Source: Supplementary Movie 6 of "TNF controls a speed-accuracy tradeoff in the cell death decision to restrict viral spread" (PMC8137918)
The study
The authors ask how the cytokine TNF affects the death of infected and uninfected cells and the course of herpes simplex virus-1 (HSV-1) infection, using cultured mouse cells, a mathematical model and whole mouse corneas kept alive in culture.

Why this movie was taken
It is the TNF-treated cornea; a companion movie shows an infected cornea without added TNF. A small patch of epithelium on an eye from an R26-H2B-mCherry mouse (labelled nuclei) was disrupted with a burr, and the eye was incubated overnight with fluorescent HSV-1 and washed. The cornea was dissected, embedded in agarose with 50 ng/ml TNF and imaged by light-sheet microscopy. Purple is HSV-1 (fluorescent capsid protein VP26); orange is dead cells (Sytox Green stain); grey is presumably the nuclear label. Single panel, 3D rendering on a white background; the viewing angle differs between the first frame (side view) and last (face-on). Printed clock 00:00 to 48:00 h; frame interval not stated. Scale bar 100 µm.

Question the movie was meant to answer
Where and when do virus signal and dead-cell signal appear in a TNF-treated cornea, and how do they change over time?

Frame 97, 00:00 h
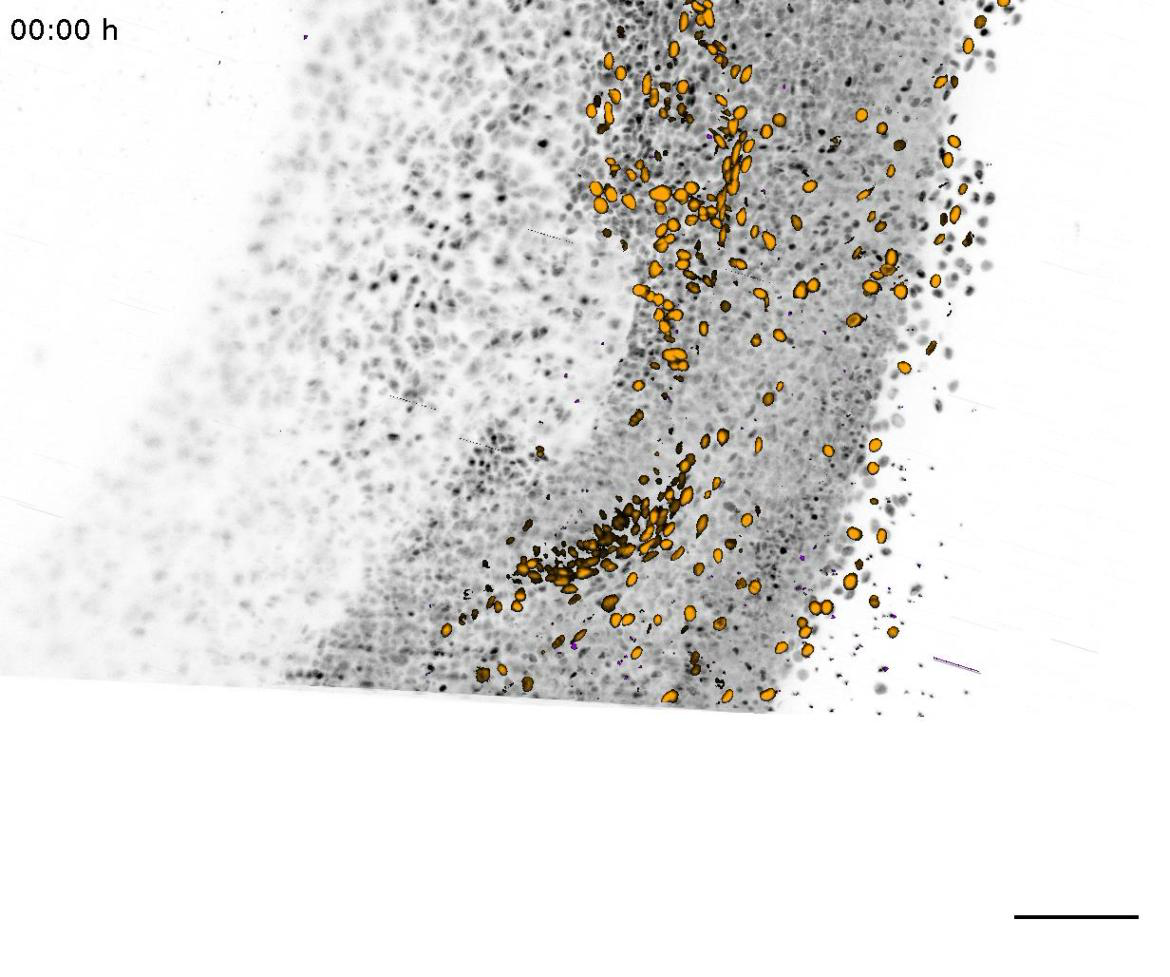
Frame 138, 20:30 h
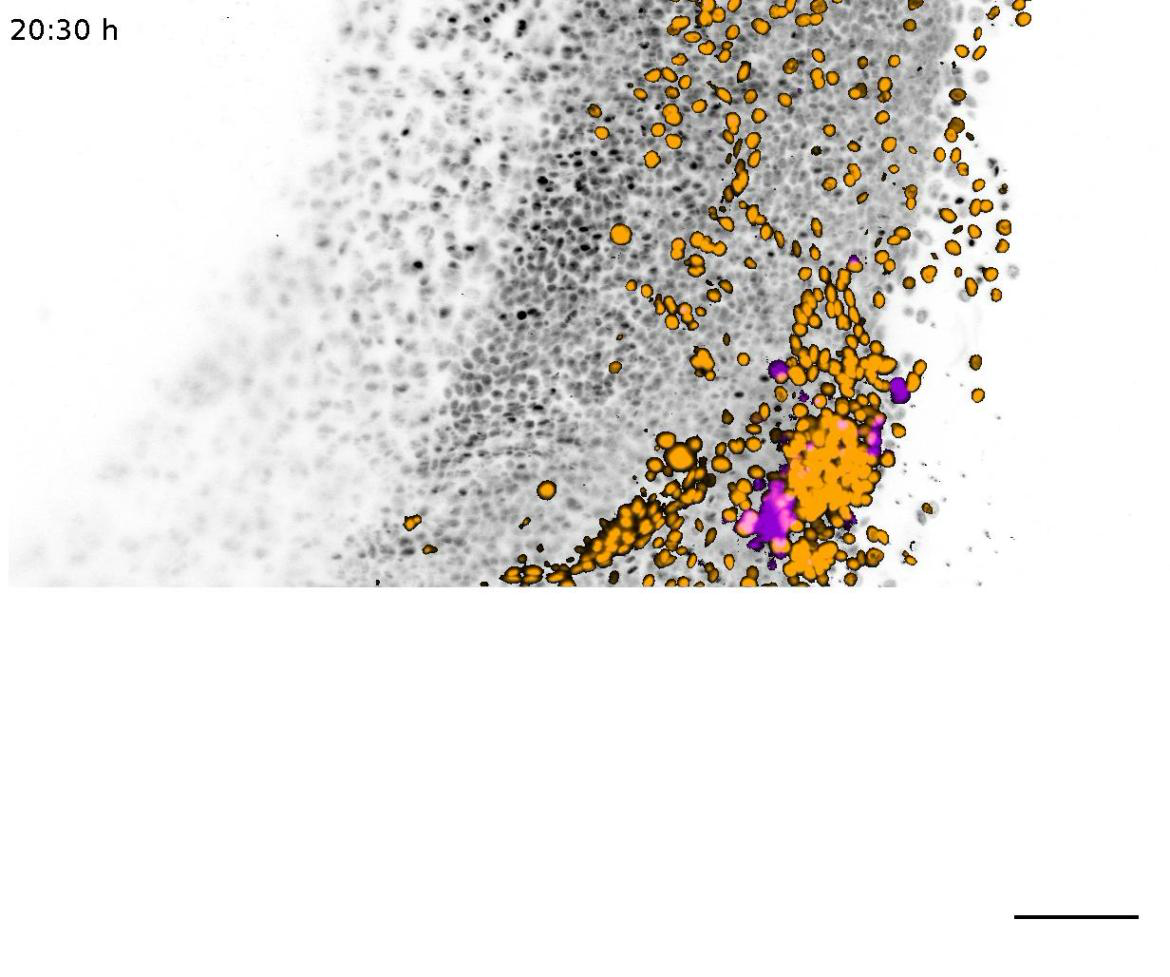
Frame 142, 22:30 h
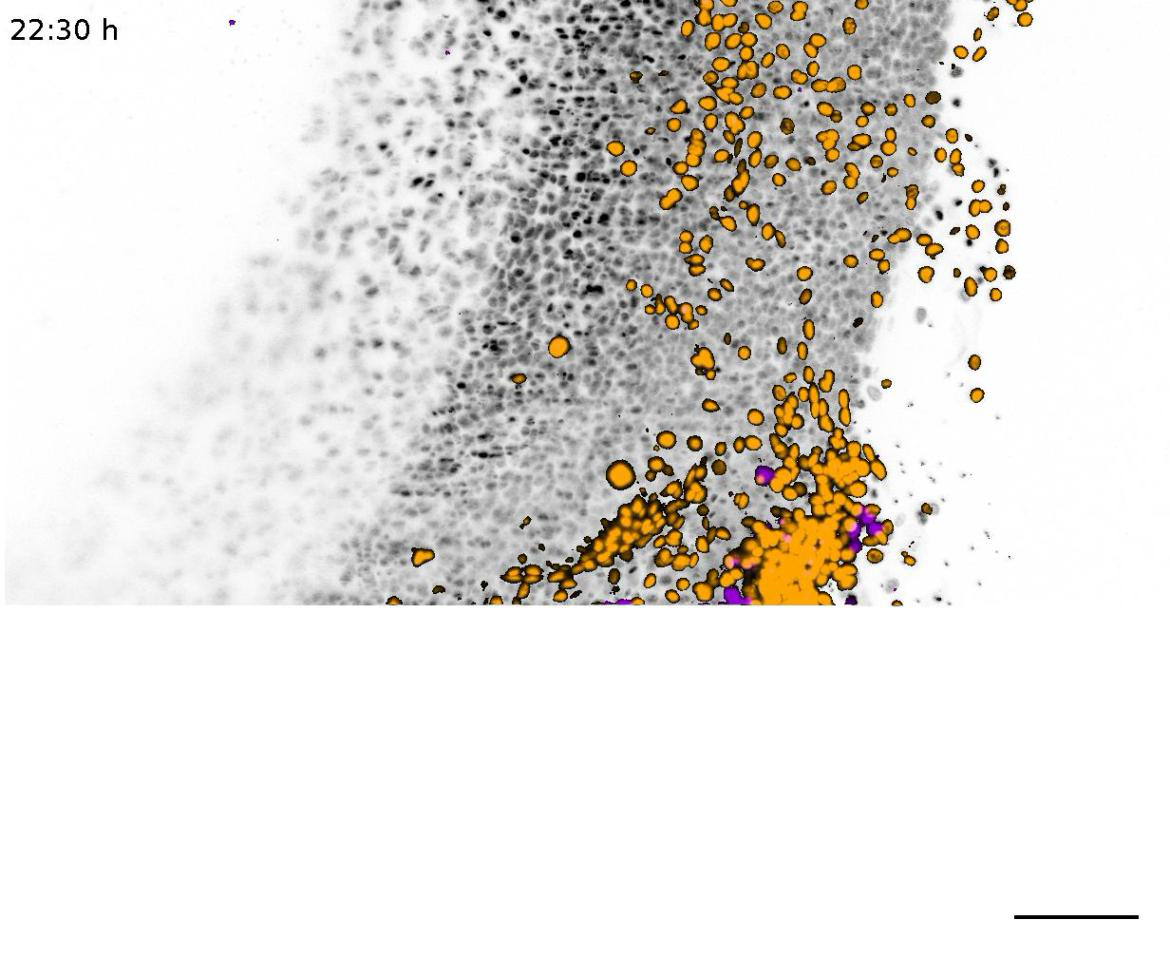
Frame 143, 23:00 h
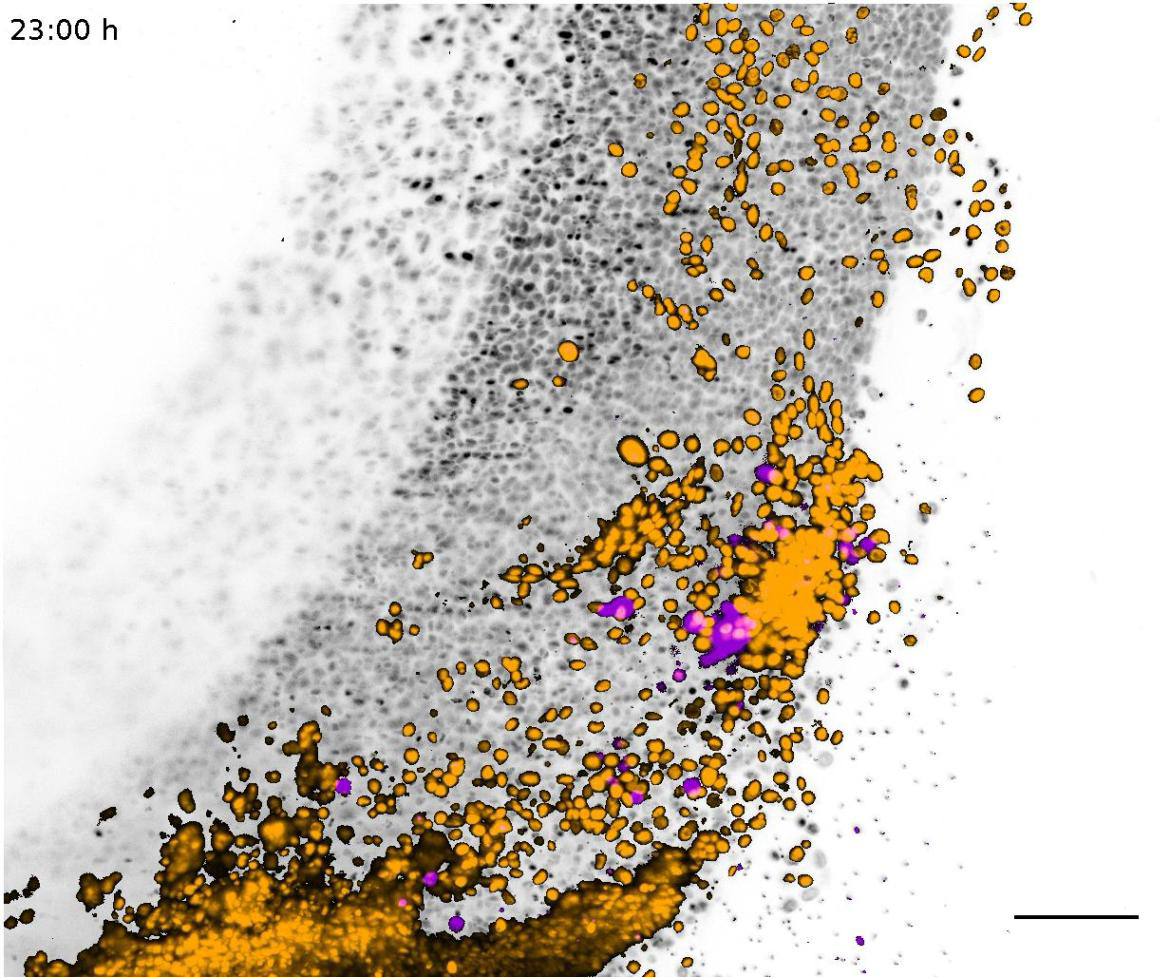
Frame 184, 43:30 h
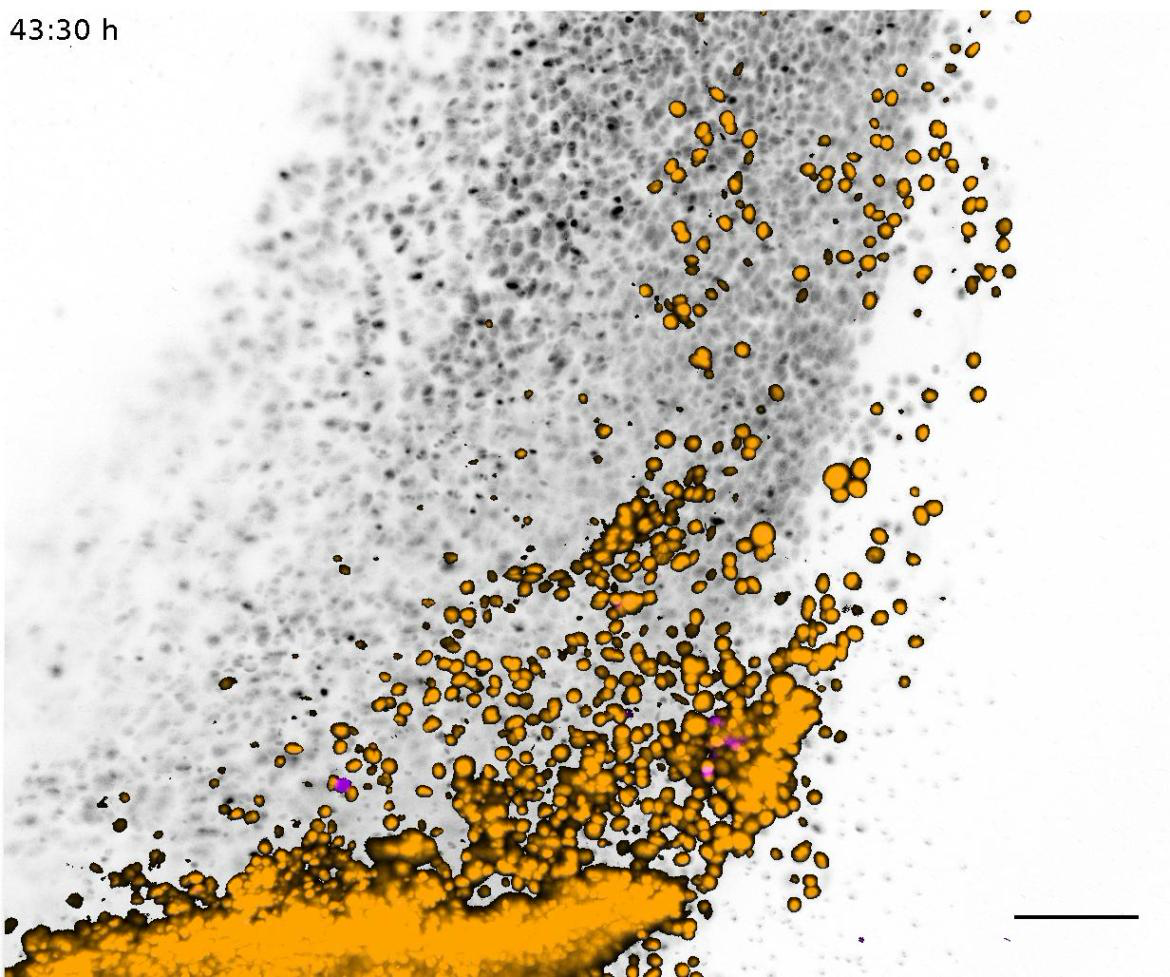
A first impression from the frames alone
A sliding epithelial sheet carries an infected, dying focus hundreds of micrometres. Seen: the cluster compacts and travels. Unstained epithelial nuclei slide the same way at roughly 30-40 µm/h, while stromal nuclei and the dead crescent stay put. The wake fills with closely packed, mostly Sytox-negative nuclei without VP26. Known: corneal epithelium closes abrasions by sheet migration, whereas HSV-1 plaques are usually pictured as growing outward from a fixed centre. Inference: wound healing relocates infected cells, so the footprint of infection reflects tissue flow as well as cell-to-cell spread. This could clear infected cells from the wound or seed distant tissue.

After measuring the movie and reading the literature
Moving eye-surface sheet carries a dying infected patch
In the one TNF-treated mouse cornea filmed, a herpes-infected, dying patch travelled about a third of a millimetre, mostly together with the living cell sheet sliding around it, whereas the patch in the one untreated cornea filmed stayed put and grew.

What could not be tested comes first: there are no raw stacks, so there is no depth, no 3D track of single nuclei and no migration block, and there is one focus in one TNF-treated cornea.

Within those limits the movement is real. From about 6 to 30 h the mixed virus and dead-cell cluster travels 352 µm net, 563 µm along its path, at a median 25 µm/h in mid-run and 40 µm/h at its fastest. The dead crescent, stroma and agarose hold still to within a few pixels while epithelial blocks move up to 20 pixels per half hour.

The cluster is moving rather than being re-made ahead of itself: its pattern matches the next frame better when shifted than in place in 11 of 11 sampled pairs, in both colours. It also grows and compacts on the way.

Is it carried by the sheet? Mostly, I think. Cluster and sheet velocities correlate at about 0.7-0.9 over the run, and headings agree within about 10 degrees in frames 110-125. But these are slow series with only a few independent turns. Within the later phases the sideways correlation disappears. In frames 126-133 the angle is 43-57 degrees and the cluster turns down before the sheet I could measure; it is slower than that sheet early and mostly faster later; and it stops at the margin while the sheet continues. Flow that differs from place to place would explain this, but so would a clump gliding on the surface or a local pull. I put carriage at about 75%.

Two parts of the first reading need changing. The path is curved. And the bare notch is covered by 03:00 h, so most of the travel is not closure of that notch. What drives the flow is unknown. The speed is ordinary: mouse corneal wounds in culture close at 17-49 µm/h in coherent streams.

Behind the focus, packed nuclei without Sytox or VP26 fill its former place. Clearance is suggested but confounded, because virus falls generally; seeding is not seen.

In the one untreated cornea the focus stays and its virus area grows more than twentyfold. One against one cannot tie the flow to TNF.

The source paper reports less spread and more death, and its Fig. 5 shows a 36 h still taken after the travel; I found no mention of migration. Searches found corneal sheet flow and group shedding of infected foci separately, not this combination. It is a new case built from known parts: where virus ends up in a wounded cornea need not be where it began.

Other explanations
1. Drift or the field change at frame 143: about 2%. Against: crescent, stroma, agarose fixed while the sheet moves.

2. New cells turning positive ahead while old ones fade, as the main cause: about 5%. Against: shifted beats in-place correlation in 11 of 11 pairs. For a minor part: the cluster grows during travel.

3. A clump of dead cells resting on the surface and gliding or pushed separately from the sheet: about 12%. For: near the outer edge; turns earlier and at a different speed from the measured sheet. Against: shares the sheet's heading closely in 110-125. Needs depth.

4. Infected or neighbouring cells actively moving, or a local contraction pulling the focus: about 6%. For: cluster leads the downward turn and is mostly faster in 134-147. Against: many uninfected nuclei far away flow too.

5. What drives the sheet (post-wound migration, flow to the dying margin, TNF, this cornea alone): cannot be separated at n=1 per condition.

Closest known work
Nearest opened paper: PMC2639382. Mouse corneal wounds in organ culture close by coherent cell streams with little mixing, 0.44 µm/min mean, 0.28-0.82 by stripe, closed in about 18 h, asymmetrically. Same: coherent sheet flow at the same speed. Left as new: a virus-infected, dying focus travelling with such flow, and flow continuing and changing direction after the visible notch is covered.

PMC11852777 (opened): measles foci detach as a group from airway epithelium, linked to wound-healing and live extrusion pathways. Same: an infected focus relocated as a unit. Differs: it leaves the sheet.

PMC5309814 (opened), PMC12068712 (opened), PMC7375596 (not opened): HSV-1 in cultured corneas. No moving sheet or travelling focus in the passages read.

PMC7441334 (not opened): asks whether centrifugal epithelial movement exists in mouse corneal healing.

PMC9257086 (not opened): neighbours squeeze infected cells together for extrusion; resembles the compaction.

PMC10249495 (not opened): vaccinia-induced migration of infected cells, an active counterpart.

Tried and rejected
Median flow of all confident blocks within 190 px of the cluster fell to about zero after frame 125; I replaced it with moving blocks upstream and retested with and without a speed cut and without the crescent, a choice made after seeing the first result. A mirrored-frame null was too loose for a strict threshold. My earlier statement that the cluster lags the turn of the sheet is withdrawn: the numbers in a check show it turning down first. The orange jump at frame 143 is the field enlarging, not new death. Early Movie 5 motion looks like registration and was not used. Centroids after frame 172 hop between small spots and were ignored. A remembered paper on herpes-infected keratinocyte migration was not found and is not relied on.

